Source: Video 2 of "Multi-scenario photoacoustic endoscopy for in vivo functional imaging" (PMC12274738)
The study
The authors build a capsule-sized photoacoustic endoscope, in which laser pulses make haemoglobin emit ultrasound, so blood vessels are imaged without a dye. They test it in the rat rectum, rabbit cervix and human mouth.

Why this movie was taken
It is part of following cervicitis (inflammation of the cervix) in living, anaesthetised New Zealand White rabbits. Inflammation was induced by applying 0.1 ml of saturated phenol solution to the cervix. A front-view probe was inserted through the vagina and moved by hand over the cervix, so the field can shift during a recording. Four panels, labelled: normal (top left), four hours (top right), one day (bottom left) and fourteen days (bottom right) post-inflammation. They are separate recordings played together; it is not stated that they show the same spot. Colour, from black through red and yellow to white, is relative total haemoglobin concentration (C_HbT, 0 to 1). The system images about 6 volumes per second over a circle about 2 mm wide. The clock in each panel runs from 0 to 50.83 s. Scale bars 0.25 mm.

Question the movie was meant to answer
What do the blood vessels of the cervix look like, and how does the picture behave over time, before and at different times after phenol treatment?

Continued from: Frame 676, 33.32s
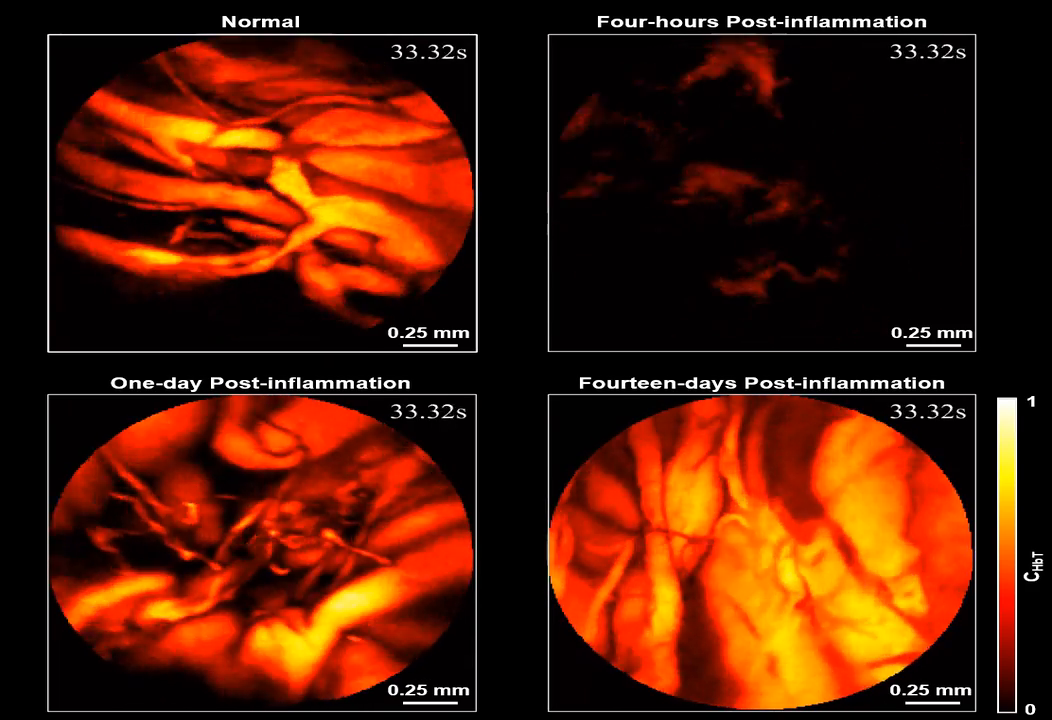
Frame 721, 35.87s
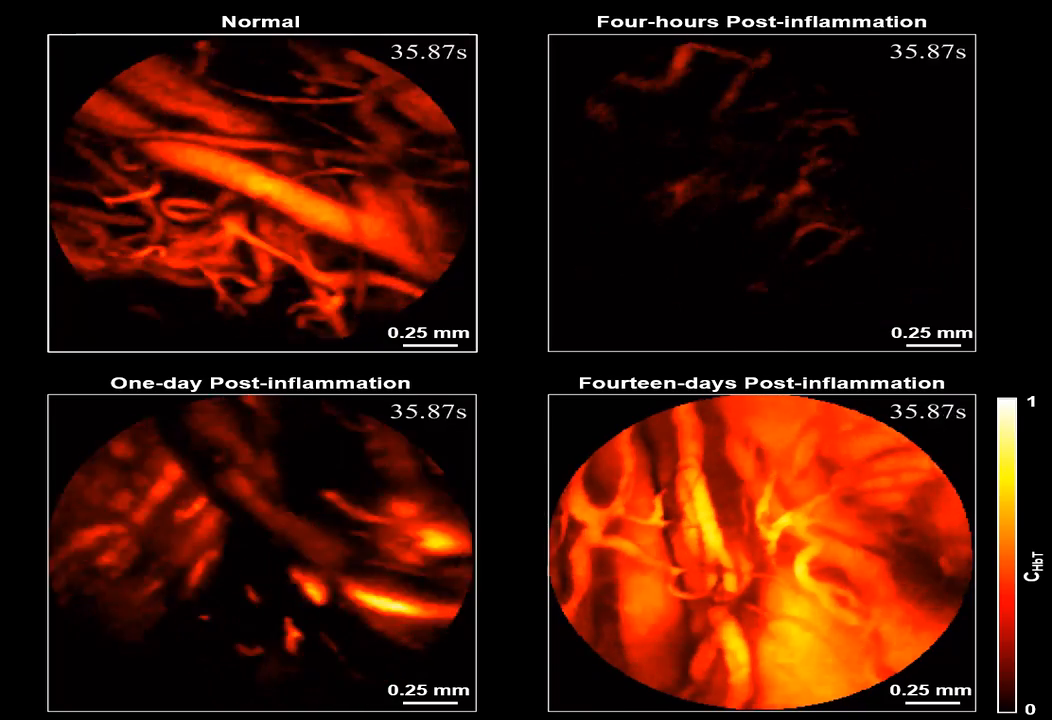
One day after phenol, the cervix has wide veins whose detected blood rises sharply while they also look wider. A hairpin-shaped vein and a straight trunk, on either side of the twisted knot, both climb toward maximum C_HbT by 34.68 s, and the trunk goes from about 0.21 mm across at 33.32 s to about 0.25–0.3 mm. Congested veins refilling as probe pressure eases could do this, but so could better light delivery, which also broadens a blurred outline. By 35.36 s straight, slender vessels replace the knot, then only separate segments remain, so the probe has probably moved on.

At fourteen days, curled branches converge in star-like clusters over straight trunks and hold their pattern from 34.68 s. They resemble venules draining into collecting veins; whether they are new or original is unknown.

The untreated junction crowds and bends until 35.02 s, suggesting slack vessels folding as the mucosa deforms. A straight trunk among coiled branches then appears.

At four hours, a forked segment persists from 34.17 to 35.02 s, and winding segments follow. The ragged patches at 33.32 s had changed by 33.66 s, leaving leakage unsupported but not excluded.

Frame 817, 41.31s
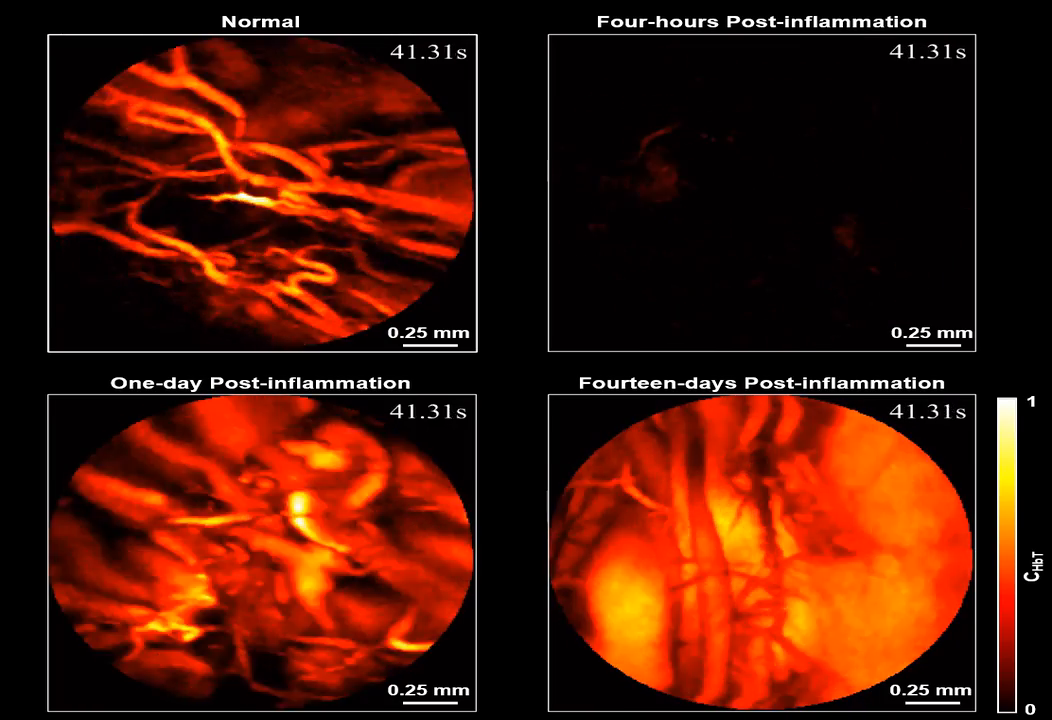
One day after phenol, the cervix has wide veins that join at blood-rich confluences. The Y-shaped junction of 31–32 s comes back into view from 36.04 s with the same side patch and reaches maximum C_HbT again, keeping its form as it slides past until 37.74 s. The probe has revisited one site, and its filling was steady over about five seconds. A broad trunk among fine branches follows, then thin, winding vessels over wider ones, and a crowded bed by 41.31 s. Both calibres clearly carry blood; congestion remains plausible, but the path of the probe explains this sequence.

At fourteen days, parallel trunks and a central cluster of fine vessels hold their arrangement while diffuse blood beside them dims and brightens, so the deeper signal changes without rebuilding. By 41.31 s, vessels look darker than the pools behind them, again fitting shading.

At four hours, branching segments reconnect into a tree between 39.6 and 40.3 s, then nearly vanish between 40.46 and 41.31 s, too fast for vessel loss.

The untreated mucosa turns patchy and blurred from about 37 to 40.5 s before sharp, looping branches appear, so ragged patches alone cannot indicate leakage.

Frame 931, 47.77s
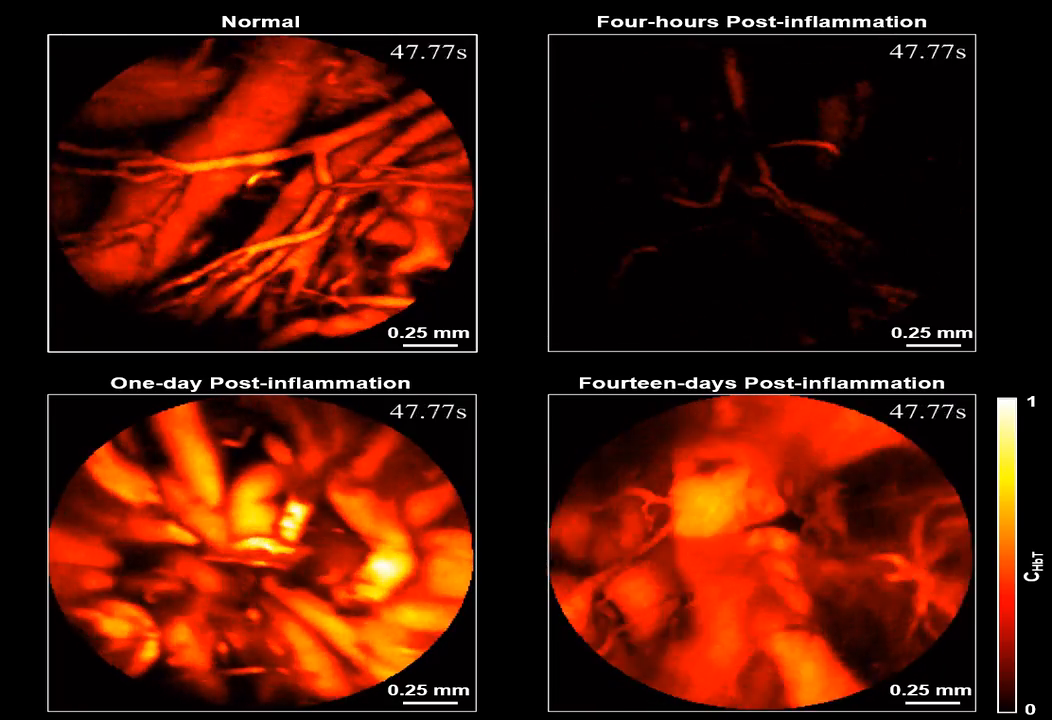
The untreated cervix shows its two vascular layers in one stable view: from 45.22 s, apart from a brief tilt at 45.90 s, a forked superficial vessel crosses a trunk about 0.25 mm wide, beside parallel venules that shift together without clear calibre change. By 47.77 s some thin branches look darker than that trunk, so shading occurs in healthy mucosa too.

At one day, stout vessels, many about 0.2 mm wide, converge around a dim centre and hold their width and near-maximum C_HbT from 45.22 s. This steady filling fits congestion, but normal collecting veins converging, perhaps around a mucosal fold, would look similar. Their layout resembles the cluster at 21–24 s, so it may be the same site.

At four hours, a diffuse trunk returns by 42.50 s and fades by 44.2 s; a thick, curved vessel among branches then appears at 45.90–46.41 s, followed by a slender tree that partly breaks up by 47.77 s. Blood remains in both calibres, though C_HbT stays low, averaging at most about 0.055 against 0.19 in the untreated view.

At fourteen days, deep blood floods the view by 43.52 s, then separates into trunks. Star-like fine vessels lie in a dim area beside them, so the deep pool is regional, not uniform congestion.

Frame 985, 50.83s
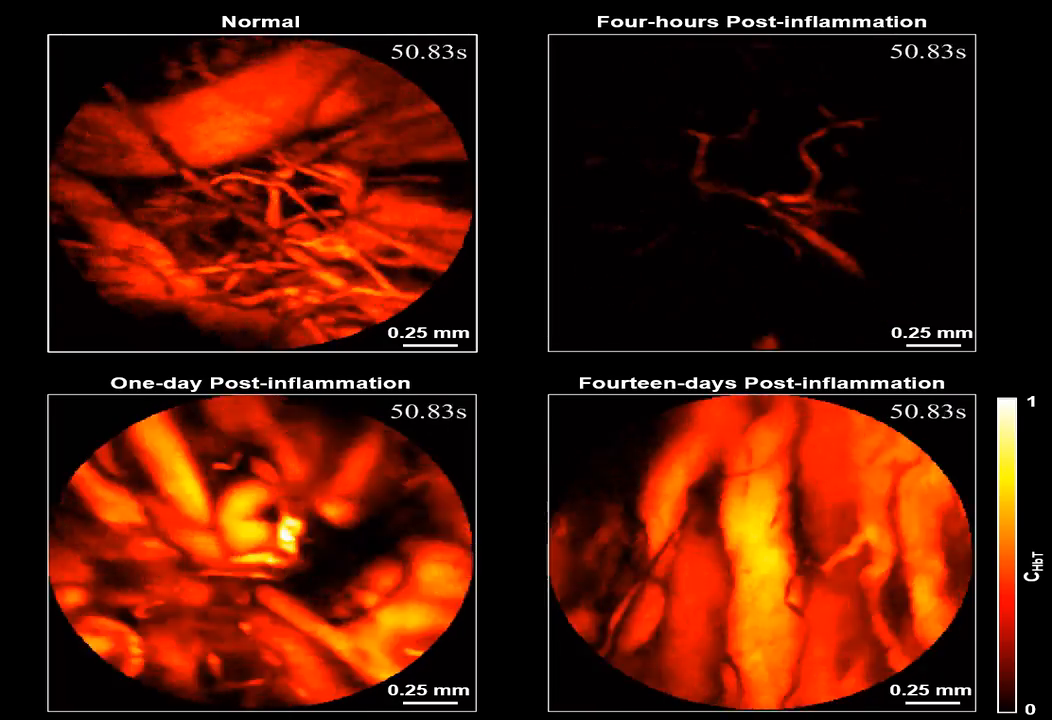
One day after phenol, the cervix keeps its engorged-looking vascular pattern over seconds: the hooked vein beside a near-maximum spot, and the trunk next to it, leave view by 48.28 s and return by 50.83 s with similar C_HbT and nearly the same widths, about 0.17 and 0.2 mm. The probe has revisited one site, so the parallel trunks seen between probably belong to neighbouring mucosa. The blood-rich vein across the dim centre does not return to its former position, probably because the tissue has tilted or folded.

At four hours, fine tangles and segments come and go, a rounded near-maximum spot about 0.15 mm wide shows for a single volume at 49.98 s, and winding branches then join a stem about 0.06 mm wide. Some vascular continuity survives, but C_HbT stays low.

At fourteen days, fine-vessel clusters give way to parallel trunks, one about 0.25 mm wide. The untreated forked vessels hold steady until 49.30 s, then a fine mesh between broad veins appears.

Across the movie, the four-hour bed is well filled until about 10 s and sparse after about 14 s, so its injury looks patchy rather than uniform. Low signal there and abundant blood later fit early, regional perfusion loss, then hyperaemia and recovery, but differing sites and contact leave that sequence unproven.

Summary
The cervical mucosa is supplied and drained by fine, branching vessels lying over broad veins, and haemoglobin in red cells reveals both layers. In untreated tissue, slender branches cross blood-filled trunks at 0.00 s, winding collecting vessels appear at 12.24 s, a fine network at 23.29 s and both layers together at 35.87 and 50.83 s; its veins are often 0.15–0.3 mm wide, one at least 0.5 mm (30.26 s). Four hours after phenol, the bed is patchy: fragments at 0.00 s, then a dense tangle at 5.10 s that briefly holds more haemoglobin than the untreated view, but after about 14 s only sparse trees and fragments, averaging 0.01 against 0.17. At one day, wide veins approach maximum C_HbT at 12.24, 23.29 and 50.83 s, though the view at 35.87 s is sparse. At fourteen days, dim, winding vessels (0.00 and 12.24 s) alternate with broad, blood-rich trunks (5.10 s, then 23.29–50.83 s). Most changes within a recording take a second or so and come with shifting tissue, so probe movement, contact or pressure explains them better than vessel growth or loss.

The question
The movie answers partly. It shows what the vessels look like: layered and well filled when normal; patchy at four hours, well filled at 5.10 s but sparse at 0.00, 35.87 and 50.83 s; thick and often near maximum at one day (12.24, 23.29, 50.83 s); layered and blood-rich at fourteen days (23.29, 35.87, 50.83 s). Averaged over the recordings, C_HbT is about 0.17 untreated, 0.03 at four hours, 0.19 at one day and 0.28 at fourteen days. This order fits early regional perfusion loss, then congestion and recovery, and submucosal hyperaemia and oedema are among the features used to grade phenol cervicitis in rats (PMC8650802). It does not establish that course, because sites and contact differ, untreated tissue has equally wide, blood-rich veins, and the excess haemoglobin at fourteen days could be lasting dilation or simply deeper views. Within recordings, the picture changes mainly with the probe. When the probe returns to the same one-day site, calibre is nearly unchanged, and no vasomotion or remodelling was identified.

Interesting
1. Four hours after phenol, one recording goes from a dense bed (5.10 s) to near-darkness with isolated sharp branches (after 14 s, and 50.83 s). Damage or clotting may be regional, although coagulated tissue or pressure could hide blood. Confidence: moderate that it is patchy, low on the cause. Test: hold the probe at marked sites with monitored pressure, measure flow, then look for thrombi in histology.

2. At one day the probe revisits veins: a forked one (about 7–11 and 16–18 s), a Y-shaped junction (31–32 and 36–38 s) and a hooked vein beside a near-maximum spot (45–48 and 50.83 s). Each returns with its form and high C_HbT, so these are stable, filled structures. Whether they are congested is unknown. Confidence: high that they are the same vessels, low on congestion. Test: image the same marked veins before and after phenol, with flow and depth.

3. Thin, dark, branching lines cross blood-rich trunks at fourteen days (23.29, 50.83 s). Overlying vessels probably shade the veins, and similar lines appeared in untreated mucosa. Confidence: moderate. Test: separate the depths and compare wavelengths that haemoglobin absorbs strongly and weakly; shading should weaken with absorption.

